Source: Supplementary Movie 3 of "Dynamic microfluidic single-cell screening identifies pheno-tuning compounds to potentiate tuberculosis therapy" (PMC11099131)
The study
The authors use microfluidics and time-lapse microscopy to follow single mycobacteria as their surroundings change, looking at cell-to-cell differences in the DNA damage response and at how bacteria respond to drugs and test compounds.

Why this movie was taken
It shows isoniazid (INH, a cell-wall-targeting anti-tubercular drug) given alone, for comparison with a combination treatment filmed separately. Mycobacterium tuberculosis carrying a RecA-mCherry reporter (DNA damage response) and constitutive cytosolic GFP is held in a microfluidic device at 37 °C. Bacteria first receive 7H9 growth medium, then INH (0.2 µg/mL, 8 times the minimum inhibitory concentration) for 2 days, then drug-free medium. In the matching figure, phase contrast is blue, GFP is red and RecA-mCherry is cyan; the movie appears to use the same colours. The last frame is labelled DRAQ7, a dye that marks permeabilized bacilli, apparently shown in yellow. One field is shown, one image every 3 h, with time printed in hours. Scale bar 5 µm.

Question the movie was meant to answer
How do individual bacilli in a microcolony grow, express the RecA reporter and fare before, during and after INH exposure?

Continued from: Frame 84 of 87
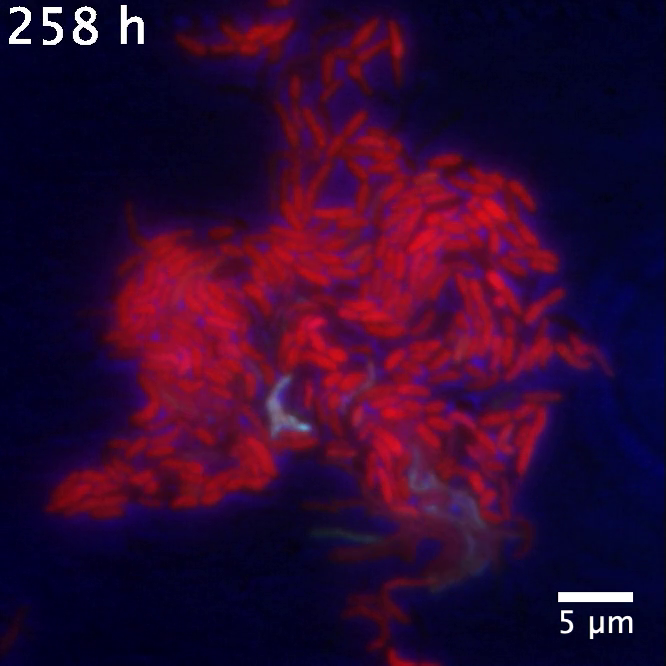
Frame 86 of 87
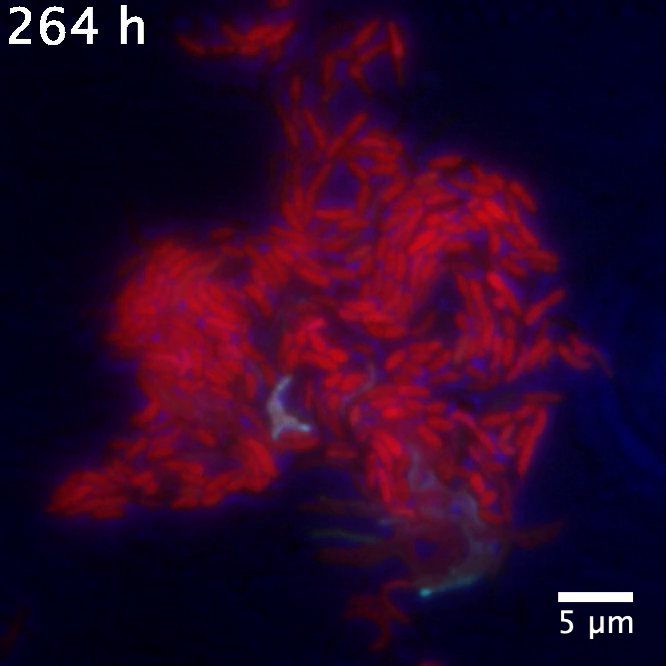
The regrowing bacilli are still extending, and a fresh RecA response appears among them, so regrowth has not ended their damage signalling. Along the lower margin of the bundle, RecA-mCherry is faint at 258 h, forms small foci at 261 h, and by 264 h becomes an intense terminal focus with a bright line trailing along the edge. RecA may be assembling on DNA damaged or stalled as replication restarts, although an aggregate near a pole is possible. This weakens my suggestion that these cells were simply repairing damage and diluting RecA.

The hooked cell on the bundle's right swings out and straightens within 6 h. That is too fast for polar elongation, so it is mostly released or pushed by the growth behind it. The GFP-dim processes on the left become slightly longer or more distinct, while the RecA-positive one among them stays put.

Most of the microcolony remains arrested, and bacilli keep failing. In the detached group below the bundle, rods that had held their GFP since early in the washout lose much of it between 258 and 261 h, far more than the colony dims. A thin rod projecting from the top of the left lobe and its neighbour fade too, probably through leakage or lysis. The RecA-positive bent cell or pair stays unchanged in outline, so persistent RecA signal here does not by itself predict regrowth.

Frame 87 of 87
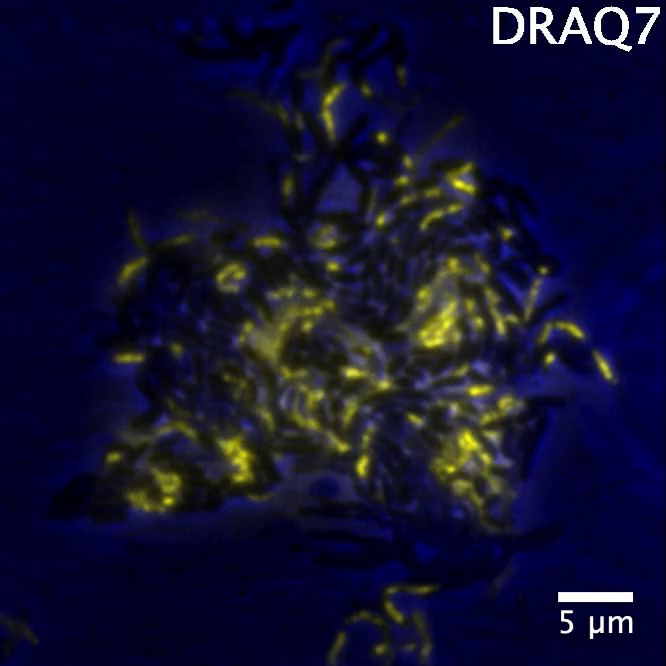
DRAQ7 now separates bacilli with breached envelopes from those that still exclude it. The dye becomes fluorescent on DNA, so its rod-like, sometimes beaded signal probably marks nucleoids in permeabilized cells. It lights the GFP-poor hollows in the right and lower-left lobes, the central gap, faded rods such as the one projecting from the left lobe, and the spot where a left-lobe rod went dark at 258 h. This supports the deaths I inferred there: those spaces hold leaky corpses, not just separated neighbours. The diffuse central signal could be released DNA or out-of-focus cells.

The regrowing bundle below the lower-right lobe is DRAQ7-negative despite its low GFP, as expected for intact, growing cells; only one rod at its outer edge stains faintly. The RecA-positive process that had stopped extending also excludes the dye. The detached group, which lost GFP abruptly at 261 h, stains. Low GFP can therefore mean dilution or leakage: its history tells them apart. Many GFP-bright rods also exclude the dye yet never regrew. Intact, GFP-bright, non-growing bacilli are also described after INH in an *M. smegmatis* mutant (PMC5589797); here they may be dormant, or inviable with an intact envelope. Staining partly overlaps the bent RecA-positive cell or pair, but crowding prevents a firm assignment. This colony thus shows mixed fates: permeabilized, intact but arrested, and a regrowing minority.

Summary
*M. tuberculosis* elongates from its poles and depends on newly made mycolic acids; KatG-activated INH blocks InhA and cuts that supply. From 0 to about 57 h, separate bacilli grew and merged into a packed microcolony, while RecA-mCherry pulsed in scattered cells before any drug. The INH label was on from 54 h and gone by 114 h. Growth continued briefly, then slowed to about 5% in area over 60–75 h and a similar gain by 99 h. Long rods resolved into shorter units by 99 h, probably by septation without elongation. A few cells induced RecA strongly, and some lost GFP.

Washout brought no prompt recovery: the colony kept its area, while single bacilli went on losing GFP to the end. From about 177 h, some 2.5 days after washout, one rod at the margin of the lower-right lobe began to extend a thin process at about 0.1 µm per hour, and its GFP dimmed as it grew. By 216 h it and neighbouring thin rods formed a small fan, which grew into a bundle by 264 h with recurring RecA foci. The final DRAQ7 image showed many permeabilized bacilli, many that excluded the dye, and a dye-negative regrowing group.

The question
Partly answered. The movie clearly shows growth before INH, near-arrest under it (frames 25–37), continued arrest of most cells afterwards, regrowth from one site (frames 59–86) and mixed membrane integrity (87). RecA induction is heterogeneous and mostly transient, occurring before, during and after INH. It does not map simply onto fate: the bent rod remained RecA-positive without growing (25–67), the left–central cell or pair lit up late without sustained growth (65–86), the first rod to regrow had no marked RecA signal beforehand, and the regrowing bundle became RecA-positive only later. One regrowing process stopped after a strong RecA response. Crowding prevents complete lineages. The colony was also chosen because it contained regrowing bacilli, so it gives no frequency of regrowth. Without an untreated control, INH cannot be separated from crowding or time, and dye exclusion does not prove viability.

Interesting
First, regrowing bacilli were thin and GFP-dim, unlike their plump, GFP-bright arrested neighbours. The first of them started as bright as its neighbours and dimmed while elongating, so dilution by growth is the likelier explanation; a distinct persister or resistant lineage is not excluded. In the companion movie of the combination treatment, a bright rod also dims as it regrows, and its progeny carry small RecA foci. Re-expose regrowers to INH, sequence them (*katG*, *inhA*) and trace their ancestors at lower density.

Second, RecA rose in regrowing cells after growth had restarted, and one process then stalled while its neighbours continued. Damage exposed by restarting replication could decide whether regrowth is sustained. Confidence is low, since this is one cell. Follow many regrowers with RecA and a replisome marker.

Third, many arrested bacilli excluded DRAQ7 almost a week after washout. They may be dormant, or unable to divide despite an intact envelope. I am fairly confident of dye exclusion, but not of viability. Extend recovery, add a metabolic reporter or fluorescent D-amino acid, and test regrowth of sorted cells.

